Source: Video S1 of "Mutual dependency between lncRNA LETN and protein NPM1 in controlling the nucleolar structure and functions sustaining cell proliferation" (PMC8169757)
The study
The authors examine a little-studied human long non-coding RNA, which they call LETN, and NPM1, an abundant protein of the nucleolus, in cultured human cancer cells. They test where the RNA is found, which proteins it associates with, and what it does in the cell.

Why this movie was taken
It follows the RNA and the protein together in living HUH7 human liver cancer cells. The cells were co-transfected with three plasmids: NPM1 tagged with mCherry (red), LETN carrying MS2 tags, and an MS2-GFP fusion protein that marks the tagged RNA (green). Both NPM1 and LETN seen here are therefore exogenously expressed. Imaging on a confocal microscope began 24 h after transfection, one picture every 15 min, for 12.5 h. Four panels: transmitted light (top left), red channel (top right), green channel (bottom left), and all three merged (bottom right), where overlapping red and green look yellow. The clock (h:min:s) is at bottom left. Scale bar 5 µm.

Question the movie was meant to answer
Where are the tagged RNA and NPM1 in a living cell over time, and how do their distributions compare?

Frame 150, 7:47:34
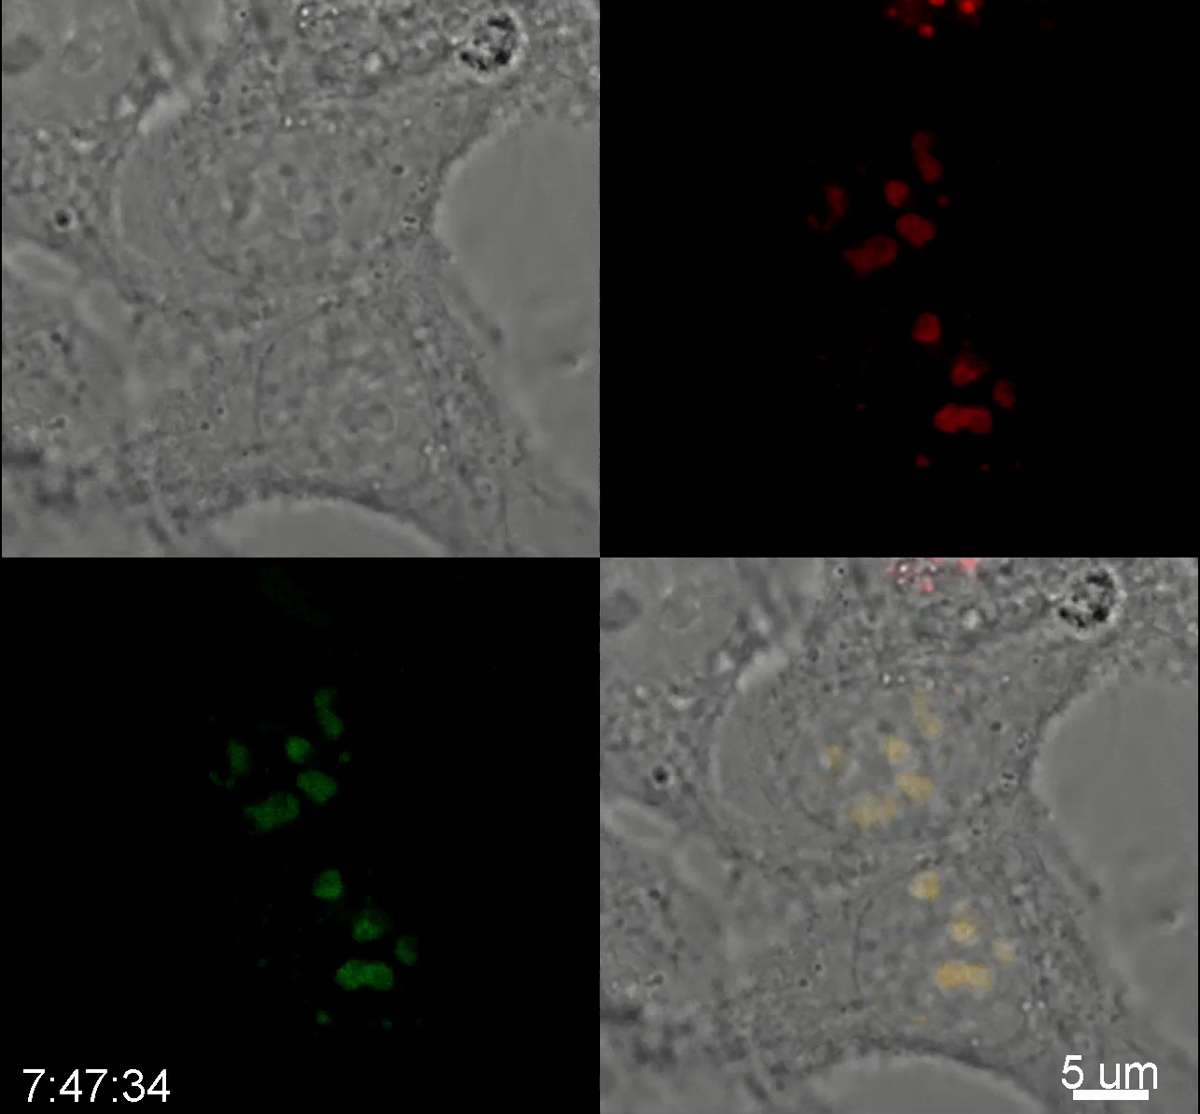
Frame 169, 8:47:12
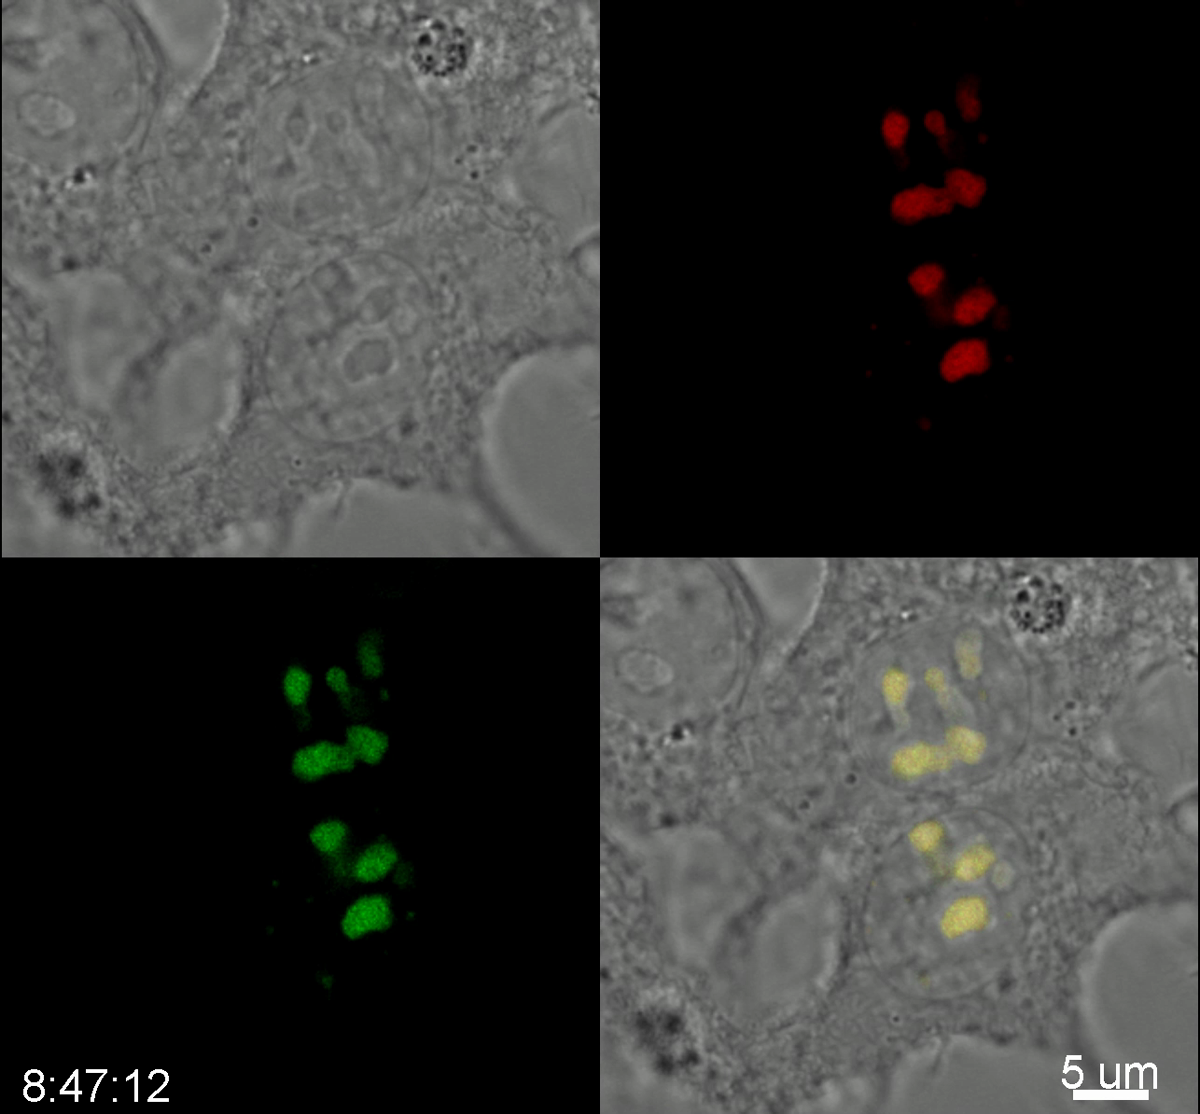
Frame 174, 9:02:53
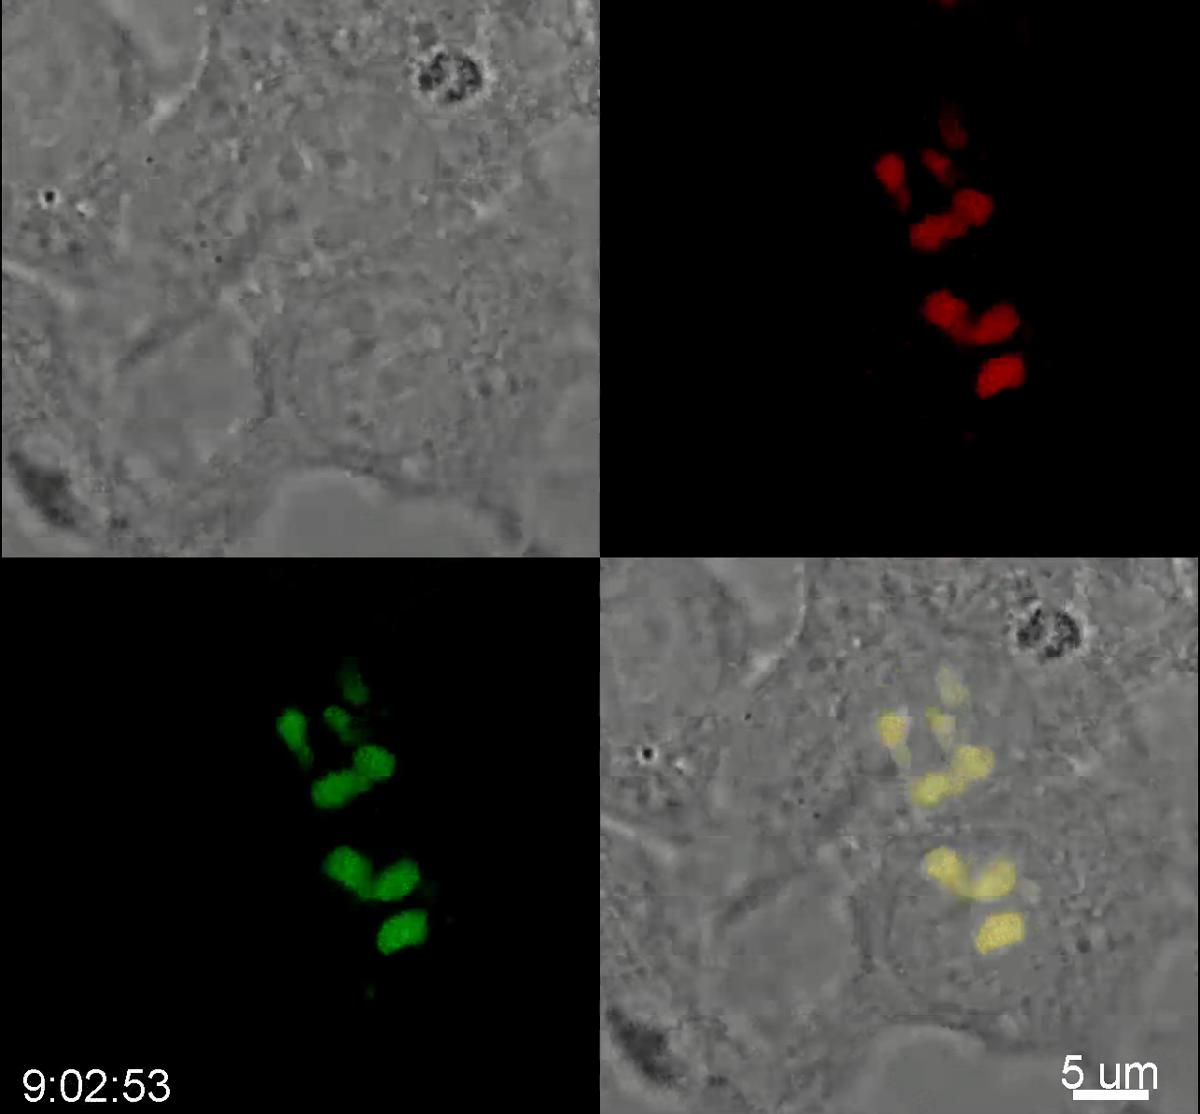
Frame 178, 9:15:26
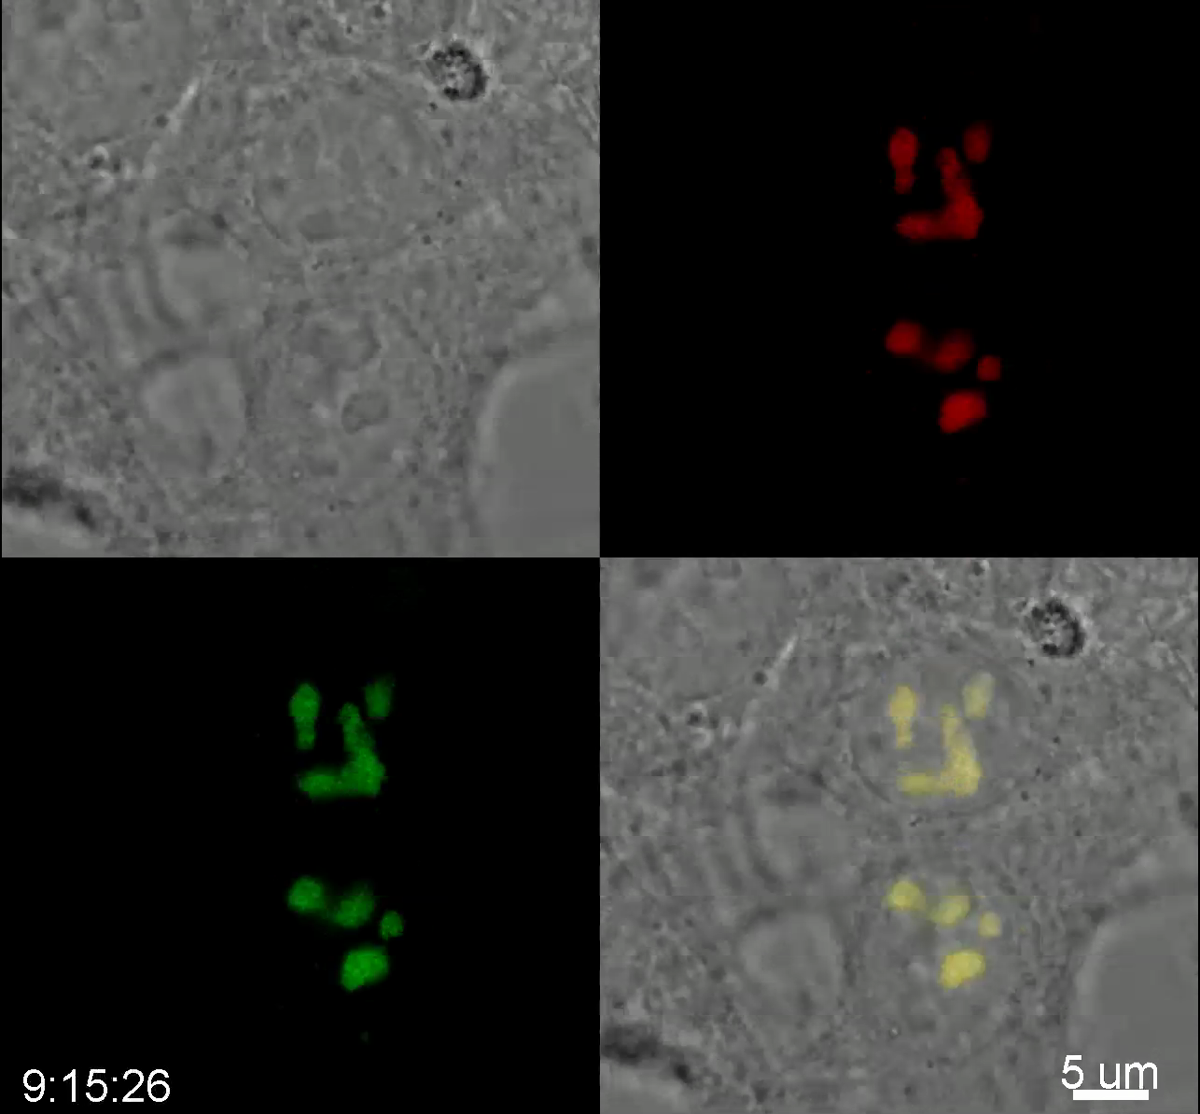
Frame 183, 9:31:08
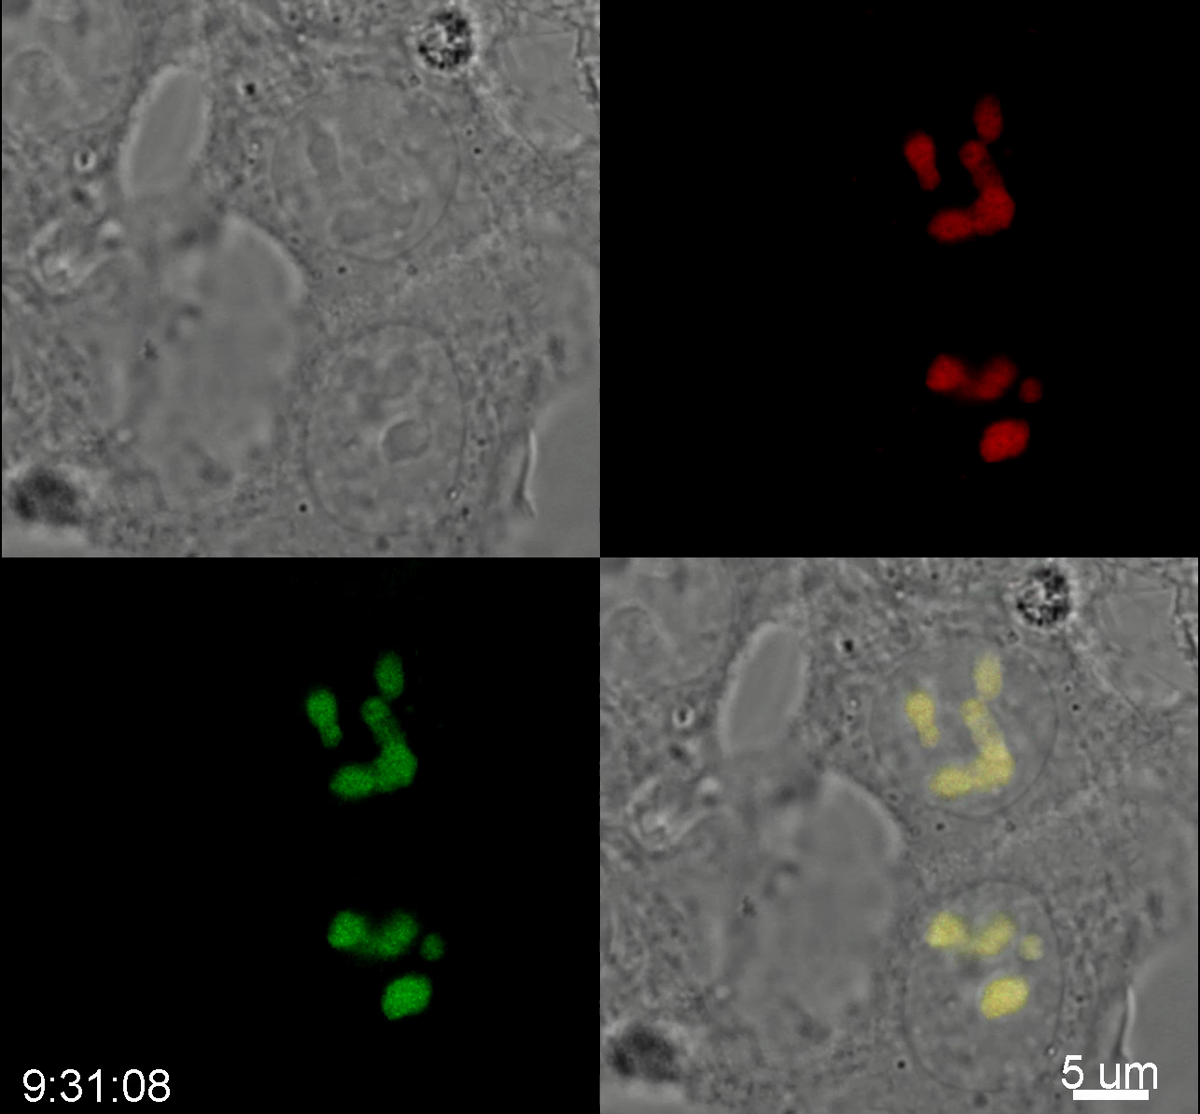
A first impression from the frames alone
LETN reporter recovers more slowly than NPM1 in newborn nucleoli, equally in both sisters. Seen: the new bodies are NPM1-weighted at 7:47 and 8:12 and balanced by about 8:47. The notes give LETN:NPM1 of about 0.5 at 7:16, 0.7 at 7:47 and 0.94 at 8:47. The ratio was near 1 before mitosis, and equally dim parts of the parent showed no deficit. Established: transcription is low in mitosis, and nuclear proteins must be re-imported after it. Inference: an NPM1 scaffold may re-form with sub-normal LETN, so full LETN loading would not be needed for NPM1 to condense. LETN may need new synthesis, or MS2-GFP may return or rebind late. This is one division, and another movie from the same paper reportedly showed EGFP ahead of mCherry, so a general rule is doubtful.

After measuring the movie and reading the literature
RNA and partner protein refill nucleoli unequally after division
In one filmed division the displayed LETN reporter refilled the newborn nucleoli later than NPM1, but in the only other filmed division LETN ran ahead through most of the refilling, so these movies do not show that LETN is generally late.

When a human cell divides, its nucleoli dissolve and are rebuilt in each daughter. The first reader saw the green LETN reporter return more slowly than red NPM1, equally in both sisters, and suggested NPM1 can rebuild a nucleolus while LETN is scarce.

The decisive controls (MS2-GFP alone, another MS2-tagged RNA, swapped fluorophores, raw z-stacks) do not exist here, so the cause is untested. The one repeat available came out largely against a general LETN lag.

The observation itself holds in this division. Green/red is 0.93-0.97 shortly before mitosis, 0.52 at 7:16, 0.69 at 7:48 and 0.94 at 8:47; equally dim parent pixels show no deficit, and the change is one of slope. The sisters match closely from 7:32 to 8:47, though at 7:16 they read 0.32 and 0.53 from weak signal. The delay is about 6-22 min, around one sampling interval. After about 10 h the sisters diverge.

Video S5 holds the only other division. There green/red climbs to about 1.9 in both daughters, then falls to about 0.95, while a non-dividing neighbour stays at 0.31-0.36 in frames 19-32 (0.24-0.40 over the whole film). Red trails green by roughly half an hour, with green partly saturated late. Two points count the other way: the very first S5 specks were red-weighted (0.55-0.91, weak signal), and S5's ratio depends on brightness. S2-S4 show no division in sampled frames. So the mismatch occurs in 2 of 2 divisions and the LETN lag in 1 of 2.

The paper's figure adds doubt. Fig. S13b, same cell, shows faint green near chromosomes at 6:45 and green specks comparable to red at 7:15. At 12:30 it makes the upper sister greener, whereas the movie makes it redder, so the two differ in plane, projection or processing. This comparison is by eye.

The best reading (inference, about 60%) is that two overexpressed reporters refill nucleoli at rates that depend on each transfected cell's supply. Display processing is the main rival (about 25%); an intrinsic LETN delay is unlikely (about 8%).

The paper calls the two "perfectly synchronized", gives no time course, and Fig. 2e skips from 6:45 to 8:30. Nucleolar proteins and RNAs on mitotic chromosomes, and nucleoli re-forming afterwards, are known. What is left is small: in these two divisions the displayed LETN and NPM1 are not strictly in step.

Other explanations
1) Intrinsic late LETN return (about 8%). For: S1, and weakly the first red-weighted S5 specks. Against: S5 from frame 19 on; Fig. S13b of the same S1 cell shows faint green specks near chromosomes at 6:45 with red diffuse, and green about as clear as red at 7:15.
2) Display processing, another optical section or projection (about 25%). For: Imaris processing; at 12:30 Fig. S13b shows the upper sister greener but the movie shows it redder, an order that no monotonic per-channel rescaling of the same pixels can swap. Against: S1 deficit is a slope, not an offset; the S5 neighbour is near flat during the transient.
3) Axial colour offset as round daughters flatten (about 5%). Against: small scatter between bodies from 7:32 on; the opposite sign in S5 is hard to fit but does not exclude it. No z-stack to test.
4) Bleaching or threshold (about 2%). Bleaching does not recover; the matched bins in S1 exclude a simple threshold.
The late red gain in one S1 sister is a separate, unexplained effect and may share cause 2.

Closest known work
PMC8169757 (source; opened): same cell; claims synchrony, gives no kinetics.
PMC4032110 (opened, passages): nearest known process; nucleolar proteins including NPM1/B23 and nucleolar RNAs coat mitotic chromosomes and nucleoli re-form afterwards. No lncRNA/NPM1 paired timing in the passages read.
PMC9151767 (opened, passages): pre-rRNA coats chromosomes from prometaphase to anaphase, by fixed FISH; cites Dundr 2000 and Angelier 2005 on reassembly (neither opened).
PMC11101645 (abstract only): U3 snoRNA and DDX21 on mitotic chromosomes.
Left as new: only that the LETN reporter and NPM1 are not in step in 2 of 2 filmed divisions, with opposite signs. Stepwise return of nucleolar parts is general knowledge.

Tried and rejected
Low-signal clipping (parent pixels of like brightness show no deficit in S1); subtracted black level (slope, not intercept); misregistration (corrected); repeated frames (distinct exposures only); saturation (absent in S1's window, present in S5 from frame 29); red debris (masked in per-sister and per-body work; frame 83 discarded). Mitotic diffuse pools could not be measured because the display clips them. The figure comparison is by eye; figure pixels were not available. Literature searches gave no paired lncRNA/NPM1 kinetics; the index covers titles and abstracts only.

